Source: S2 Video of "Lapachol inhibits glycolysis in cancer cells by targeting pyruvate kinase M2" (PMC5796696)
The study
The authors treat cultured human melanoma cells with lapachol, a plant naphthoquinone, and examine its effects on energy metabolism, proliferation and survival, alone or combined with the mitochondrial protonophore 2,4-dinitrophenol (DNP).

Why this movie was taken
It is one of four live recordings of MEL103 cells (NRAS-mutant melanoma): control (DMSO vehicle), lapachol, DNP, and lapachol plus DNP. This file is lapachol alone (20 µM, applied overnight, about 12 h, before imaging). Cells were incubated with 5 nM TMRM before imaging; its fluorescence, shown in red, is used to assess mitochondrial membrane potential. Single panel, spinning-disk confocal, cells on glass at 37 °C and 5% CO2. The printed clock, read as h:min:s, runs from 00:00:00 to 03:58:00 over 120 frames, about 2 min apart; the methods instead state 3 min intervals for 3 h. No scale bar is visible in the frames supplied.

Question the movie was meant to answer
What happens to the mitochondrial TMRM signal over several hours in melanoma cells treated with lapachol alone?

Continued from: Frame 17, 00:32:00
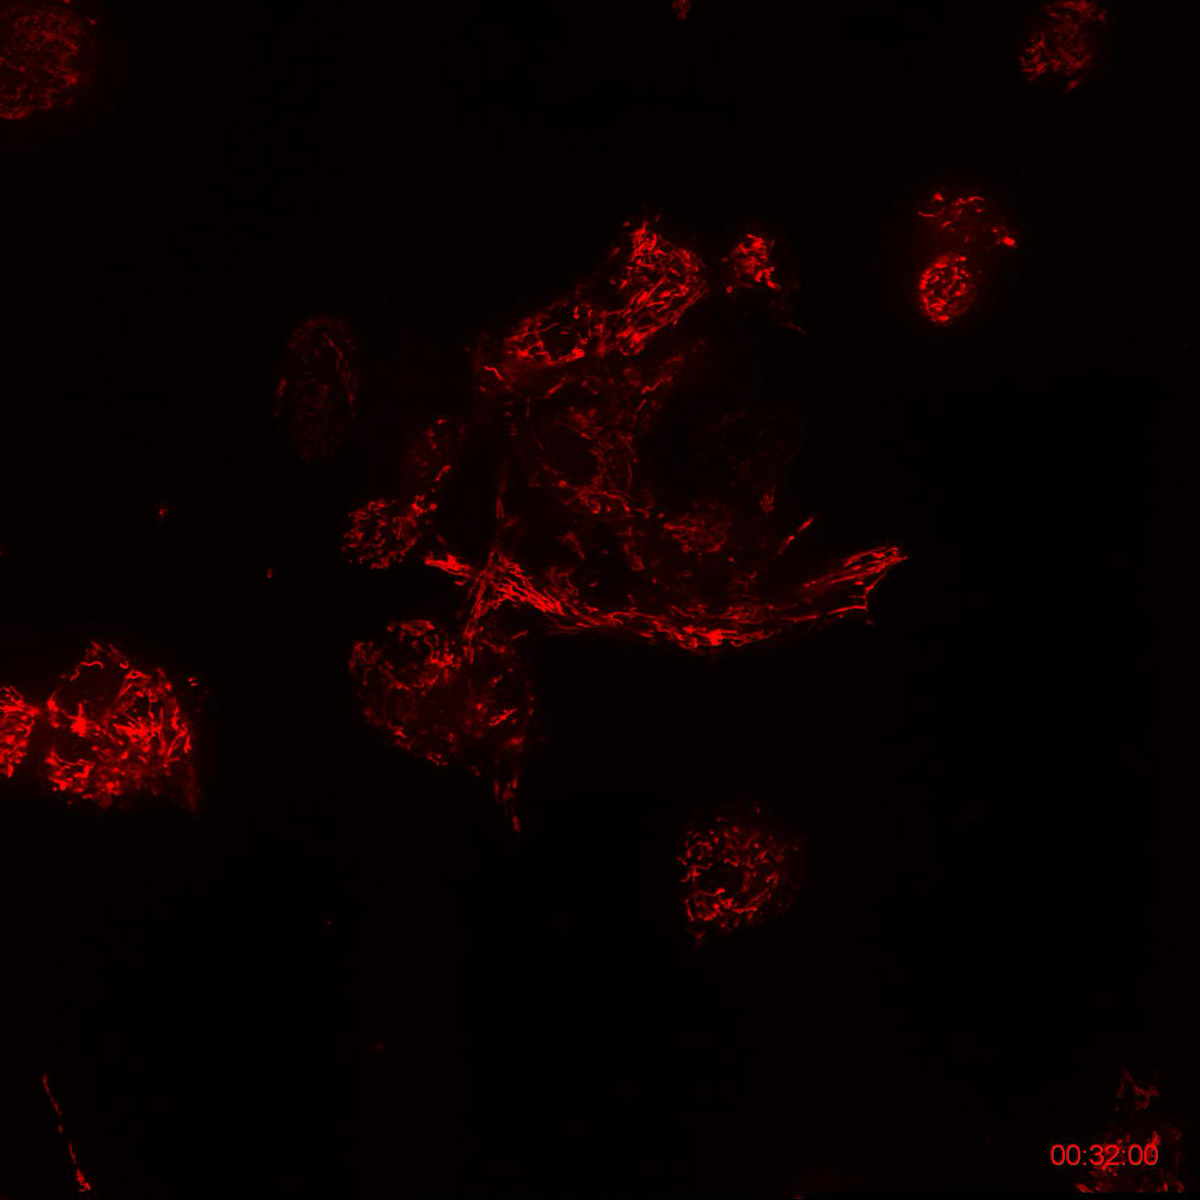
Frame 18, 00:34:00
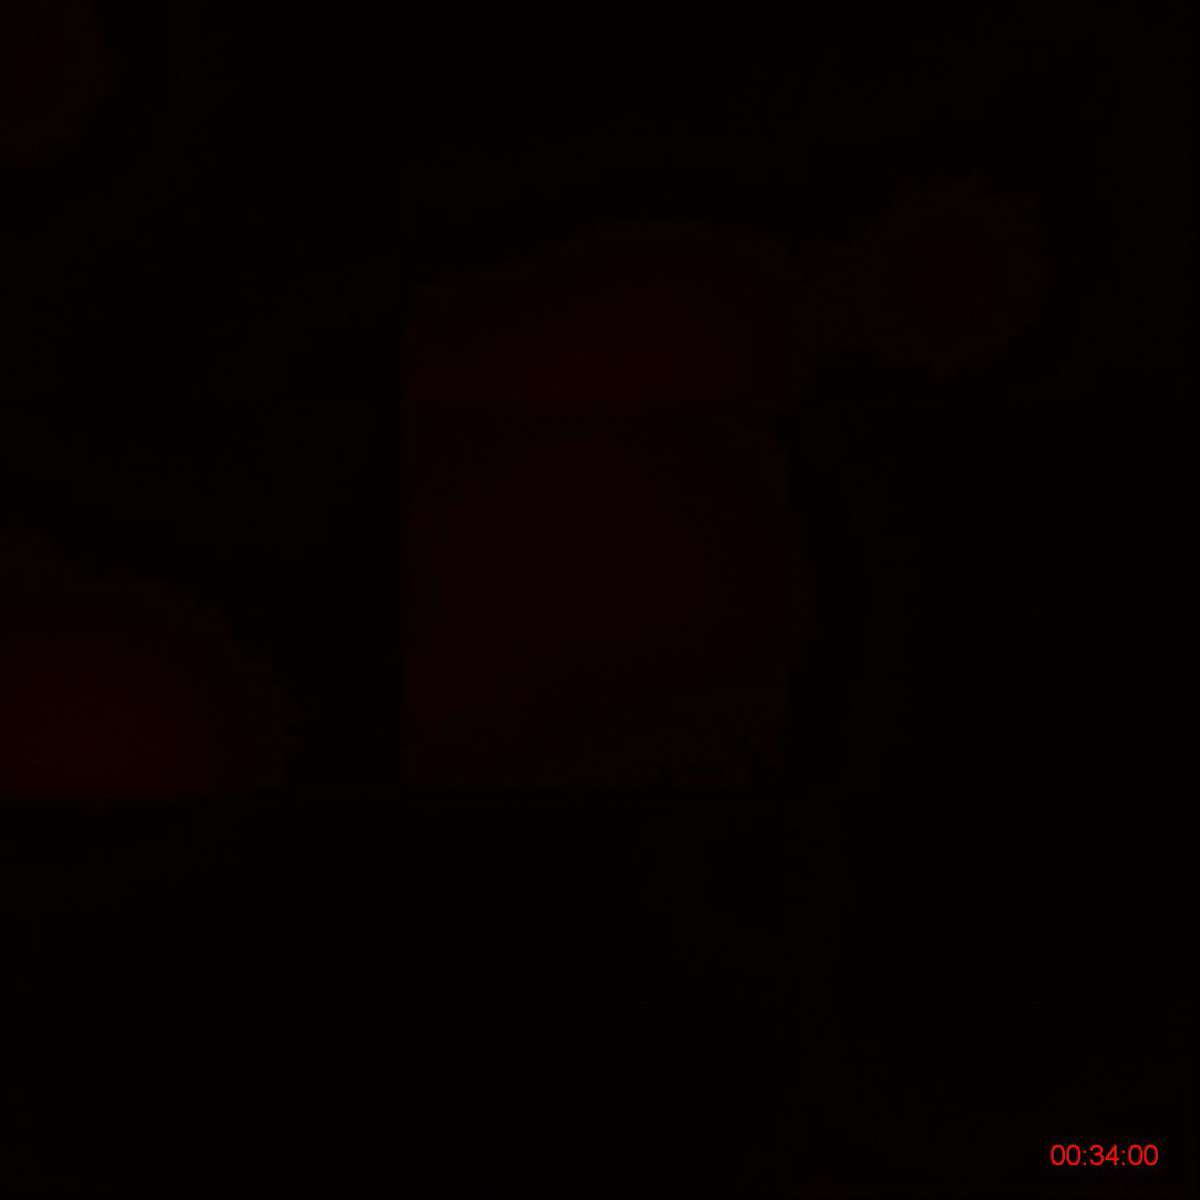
This frame cannot tell us whether the MEL103 cells kept or lost their mitochondrial potential, because the microscope has almost certainly left their focal plane. Every filament, nuclear outline and cell border vanishes within two minutes. Only broad, faint glows remain, centred on the cluster, the bright cells at its far left and the paired rounded cells, spreading well beyond where those cells' edges were.

Real depolarisation should look different: mitochondria would release TMRM into the cytosol and then the medium, dimming the cells or making them diffuse, but any remaining dye should still fill recognisable cell shapes. The glows roughly follow the earlier brightness of each group, so the cells probably still hold dye, though how much is in their mitochondria is unknown. The study's DNP recording blanks at this same clock reading, so a focus or stage fault shared by the wells is likelier than anything lapachol did. This supports the focus explanation for the 28-minute dimming; the test is whether sharp, polarised networks return.

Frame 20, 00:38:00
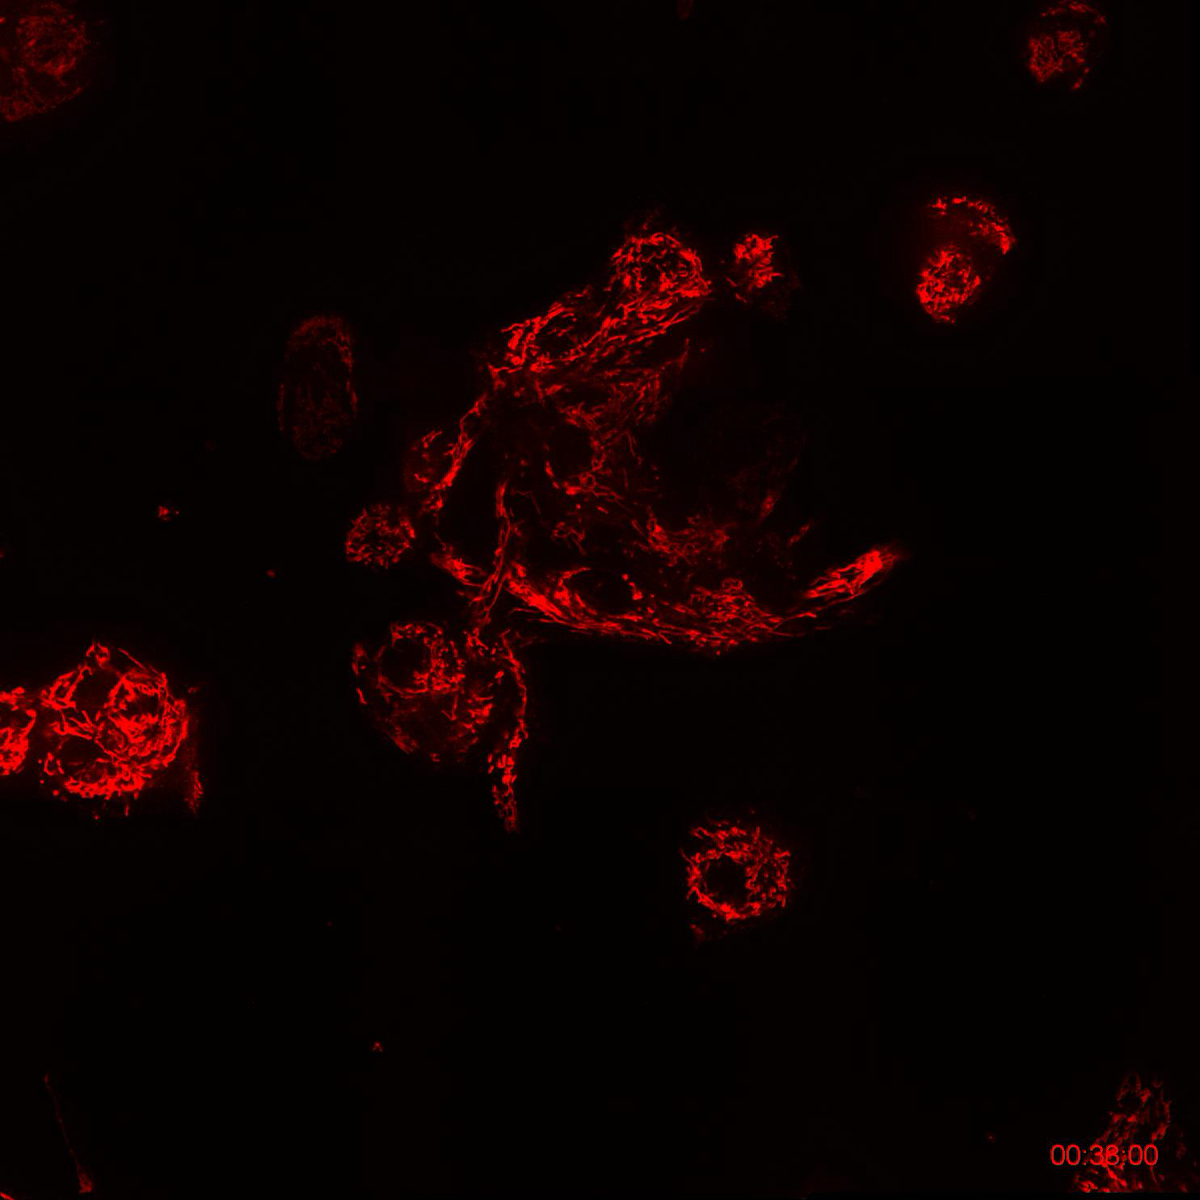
The MEL103 cells have kept their mitochondrial potential through the blank period. After one more featureless frame at 36 minutes, sharp TMRM-filled networks return everywhere within two minutes, at their brightness before the 28-minute dimming, which meets the test I set and makes lost focus the clear explanation. A real collapse would have required separate cells to depolarise, repolarise and take dye back up almost in unison. It would also probably have left swollen or fragmented mitochondria, yet long filaments still run along the cluster's lower edge and through its processes.

Between the cluster and the small rounded neighbour, a round profile now has a rim of polarised mitochondria, with a bright strand along its flank reaching the neighbour. The fading wedged cell was therefore probably a separate cell moving through the section, not the tip of a process, and it had not depolarised.

Differences between cells persist too. The faint cell remains much dimmer than its neighbours, but weak filaments are visible through its elongated body, supporting low rather than absent potential. The rightmost inner cluster cell also stays dim, with height still a possible cause. The isolated cell below the cluster keeps a clear nucleus ringed by mitochondria, while filaments still cross much of the nuclear region of the far-left polygonal cell.

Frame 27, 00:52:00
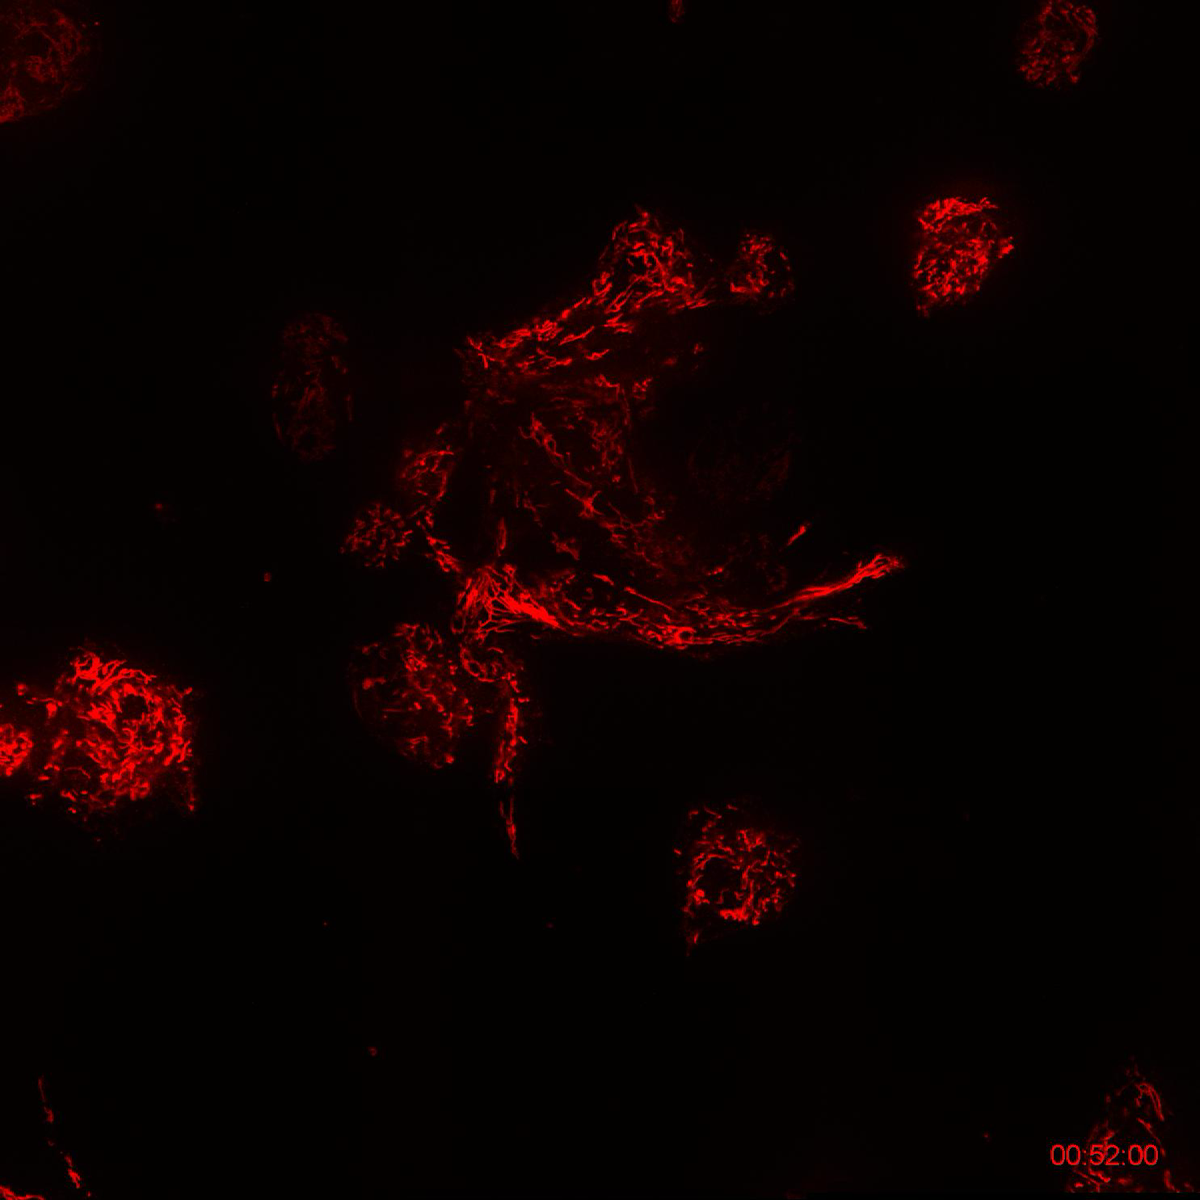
The MEL103 cells keep their mitochondrial potential over these 14 minutes, with TMRM still confined to filaments and rods and no sign of dye spilling into the cytosol. The long lower cell reshapes its far end: the broad, mitochondria-packed tip narrows into a tapered process over about eight minutes, with a second thin branch appearing beneath it from about 42 minutes. Its mitochondria stretch into parallel strands, probably following microtubules as the tip remodels. The tail below the cluster also lengthens slightly, carrying polarised mitochondria toward its end, so ATP supply seems adequate for transport and shape change.

In the paired rounded cells, an arc of mitochondria joins the two masses along one side from about 42 minutes, and the dark gap between them largely fills in by 52. This weakens my suggestion of separating daughters; the gap may instead have been a nucleus within one cell.

Inner cluster cells dim further, but several nuclear outlines also fade, so a shifted section remains likely. The faint cell stays weakly polarised, without further clear decline.

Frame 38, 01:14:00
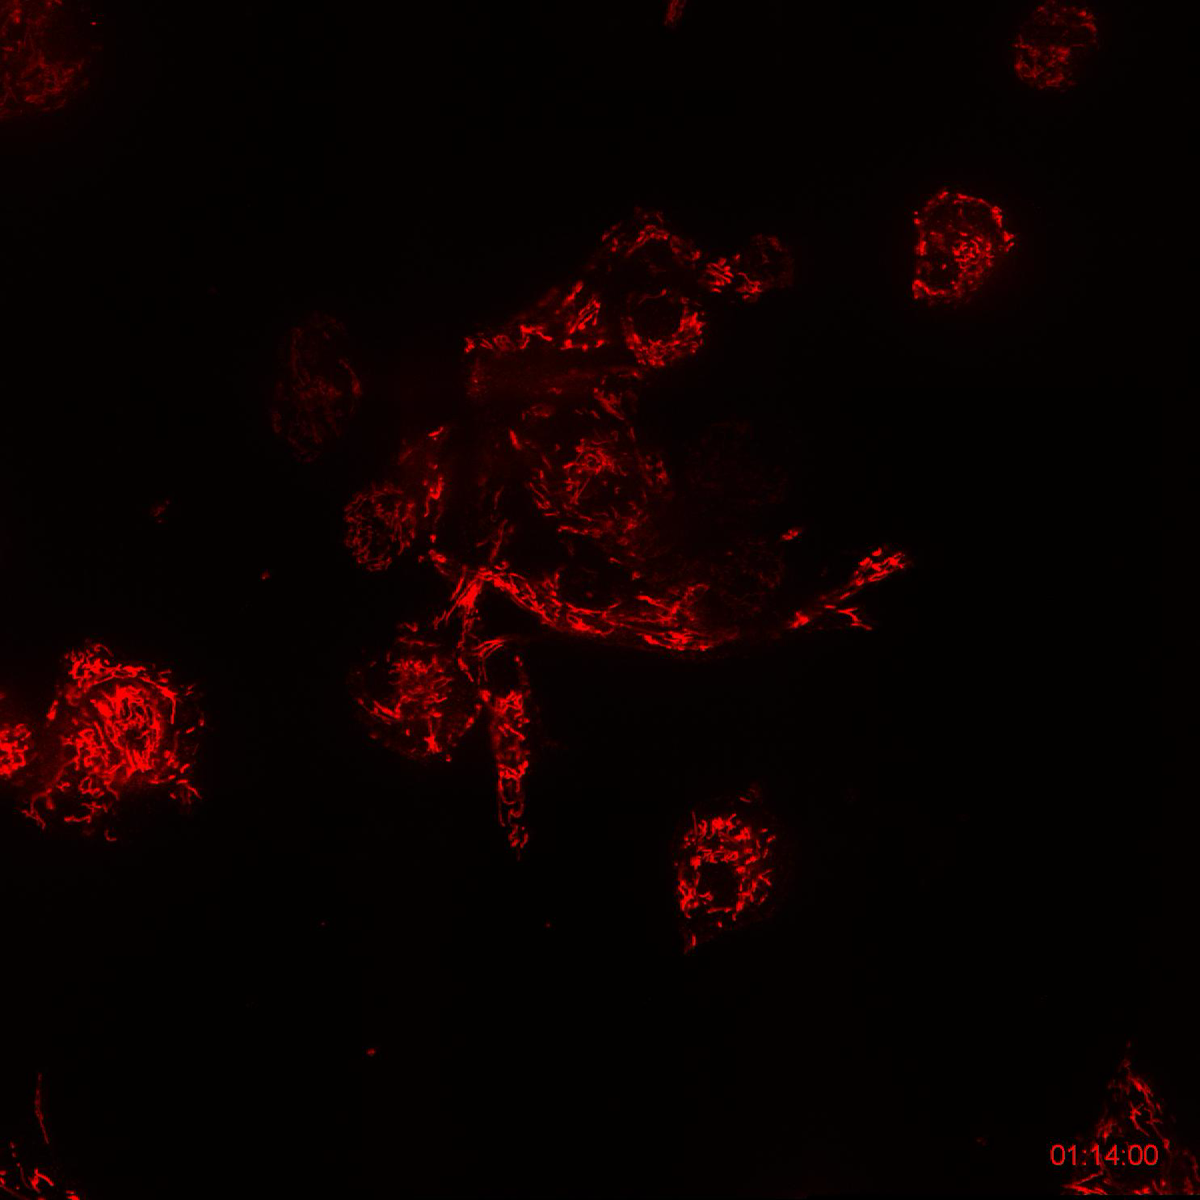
The MEL103 cells keep their mitochondrial potential while several rebuild their networks around nuclei. The clearest case is beneath the upper cluster cell's lobe. A faint round profile appears there by 56 minutes, polarised mitochondria line its lower edge by 64, and they now ring a dark nucleus. They may be moving in around that nucleus, or a neighbouring cell may be rising into the section. An inner cluster cell's long strands likewise give way to a rounded perinuclear network.

The long lower cell's strands to its far end thin after about 66 minutes, leaving a bright cluster at the tip beyond a sparse neck. Transport into the tip could do this, though the neck may have left the focal plane. The tail below the cluster widens and fills with polarised mitochondria, so delivery there seems to continue.

The paired rounded profile at the right now shows mitochondria around one dark interior, which favours a single cell over separating daughters. The small rounded cell dims, but bright mitochondria gather where it faces the cluster, arguing against outright depolarisation.

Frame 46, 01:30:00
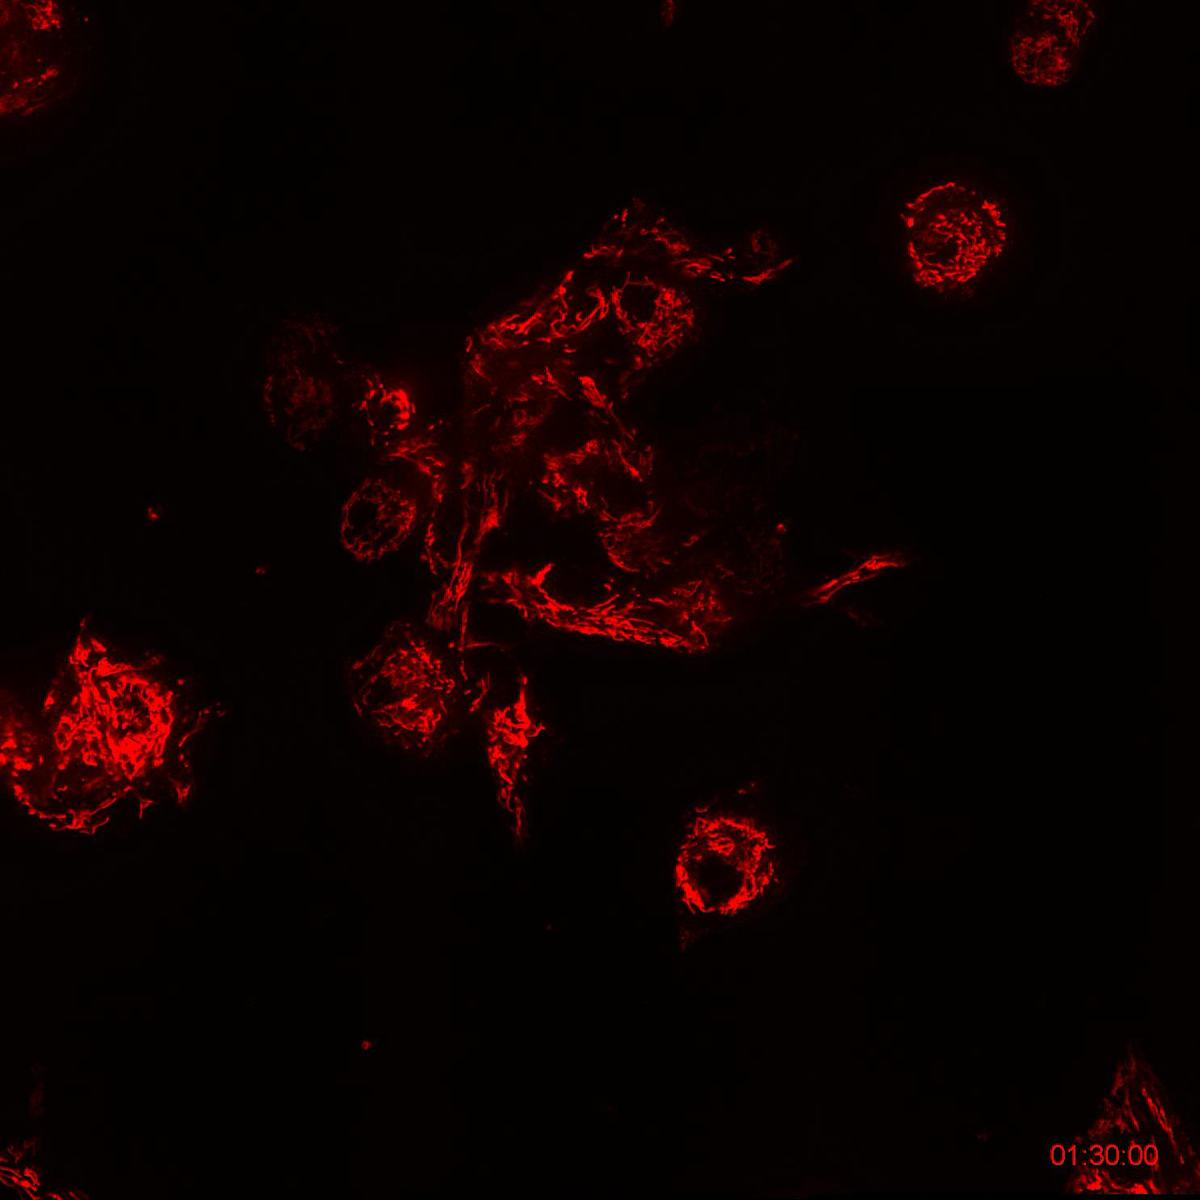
The MEL103 cells keep their mitochondrial potential and continue to remodel, with TMRM still confined to long filaments. At the cluster's left margin, a small rounded lobe next to the faint cell begins to show around 82 minutes and fills with bright mitochondria, joined to the cluster by a filament-bearing bridge. It is probably a new protrusion, or a cell body rising into the section. The faint cell stays dim beside it, so a general lack of dye is an unlikely cause; low potential or height remains.

Along that margin, mitochondria line up into long parallel strands, probably on microtubules in a stretched cell. A gap now separates them from the long lower cell's network, which suggests two overlapping cells. The lower cell's far tip narrows to one strand as its second branch fades.

The tail below the cluster compacts into a tapered body, so it is probably a separate cell rather than a process being supplied. The isolated cell below the cluster draws its mitochondria into a tight perinuclear ring. They leave its corner extension, but the extension keeps a faint outline, so the mitochondria have moved inward without the cell retracting.

